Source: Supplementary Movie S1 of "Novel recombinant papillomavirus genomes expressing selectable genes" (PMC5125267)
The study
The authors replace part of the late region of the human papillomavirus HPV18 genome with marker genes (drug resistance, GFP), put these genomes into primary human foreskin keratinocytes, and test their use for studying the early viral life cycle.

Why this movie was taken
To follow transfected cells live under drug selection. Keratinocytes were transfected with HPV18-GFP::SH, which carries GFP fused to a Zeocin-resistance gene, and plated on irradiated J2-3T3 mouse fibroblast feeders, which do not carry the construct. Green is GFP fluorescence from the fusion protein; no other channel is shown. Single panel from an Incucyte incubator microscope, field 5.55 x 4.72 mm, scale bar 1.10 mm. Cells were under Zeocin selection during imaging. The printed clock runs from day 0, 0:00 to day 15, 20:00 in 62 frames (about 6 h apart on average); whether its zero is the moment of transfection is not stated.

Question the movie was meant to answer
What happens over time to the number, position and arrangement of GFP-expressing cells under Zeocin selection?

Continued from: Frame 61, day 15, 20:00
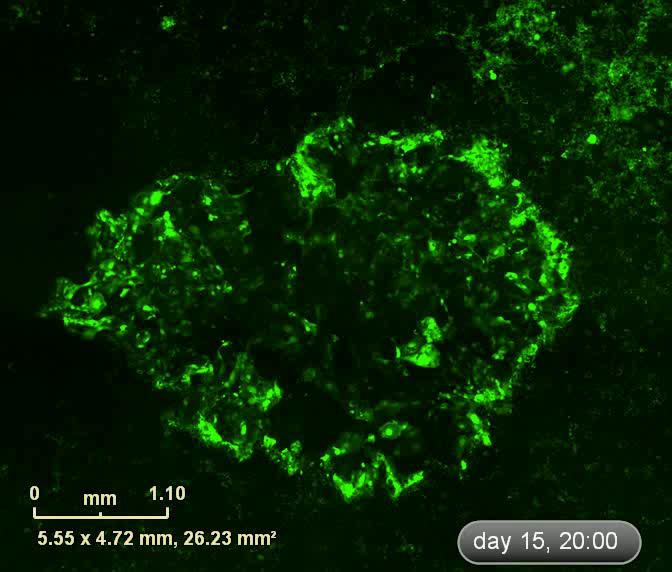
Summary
HPV18-GFP::SH keeps the viral early genes, which replicate the genome and sustain host-cell cycling, and adds a GFP-tagged Zeocin-resistance protein, a type that binds the drug and shields DNA (PMC12893952). Expressing keratinocytes should therefore survive and divide as unprotected cells, eventually including feeders, die.

At day 0 about five sources express GFP. Two are lost by day 2, 16:00. The upper group and its neighbour fail to establish from day 5 to day 10, leaving a small remnant, only a faint speck by day 15, 20:00.

The lower group alone builds a lasting colony, about 0.2 mm wide at day 0, 0.7 at day 5, 8:00, 1.2 at day 8, 1.7 at day 10, 2.5 at day 12 and 4.4 at day 15, 20:00. Its outline comes to enclose more than 300 times its starting area, too much for spreading alone, so division probably drives it. From day 8 its average radius grows almost steadily, by 6–7 µm/h. Rim migration probably explains shorter local bursts, including about 20 µm/h after background material cleared near day 11, 20:00. The interior stays patchy while expressers concentrate along much of the rim.

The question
The movie answers this partly. Separate expressing sources fall from about five to one large colony, while expressers within that colony clearly increase, although overlap prevents counting. They spread outward from one founding site instead of appearing across the field, and change from a small ring to a patchy network with a bright, discontinuous rim. Days 0 and 10 show the sorting of founders; days 13, 14 and 15 show the expansion. The displacement at day 14, 0:00 is vessel movement. Background glow builds up and drops abruptly when the plate is handled, so brightness across those steps is a poor measure of expression. Without a cell marker, unselected control or viral DNA assay, the movie cannot show total cell number, clonality, how much loss Zeocin caused, or episomal maintenance.

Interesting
1. Expressers favour the rim: by the end they cover about 60% of it but only about 20% of the interior. The first sharp dark gap was bridged within a day, whereas a later one grew to 0.5 mm, so dark areas are not fixed. Interior cells might differentiate, silence GFP, lose genomes or be missing. I am confident of the pattern, not its cause. Phase imaging, a nuclear marker, HPV DNA FISH, and keratin 10 and Ki67 staining would separate these.

2. Early brightness did not predict success: two bright, compact sources vanished, while an uneven ring founded the colony. Starting cell number, cell state or genome retention could decide this; human keratinocyte stem cells, for example, form colonies that combine faster locomotion with high proliferative potential (PMC6904747). With so few founders, confidence is low. Tracking many barcoded founders, with and without Zeocin, and measuring viral copy number would test it.

3. The margin advances unevenly, and the side facing bared ground sped up after nearby background cleared, at day 10, 1:27 (about 4 to 11 µm/h) and again near day 11, 20:00 (about 12 to 20 µm/h). Local crowding, feeder contact or sheet tension could control this. The link to clearing is tentative, since the opposite edge also sped up after the first clearing and the cleared side later stalled and restarted. Labelled feeders, local feeder removal, traction measurements, and blocking division or myosin separately would help.

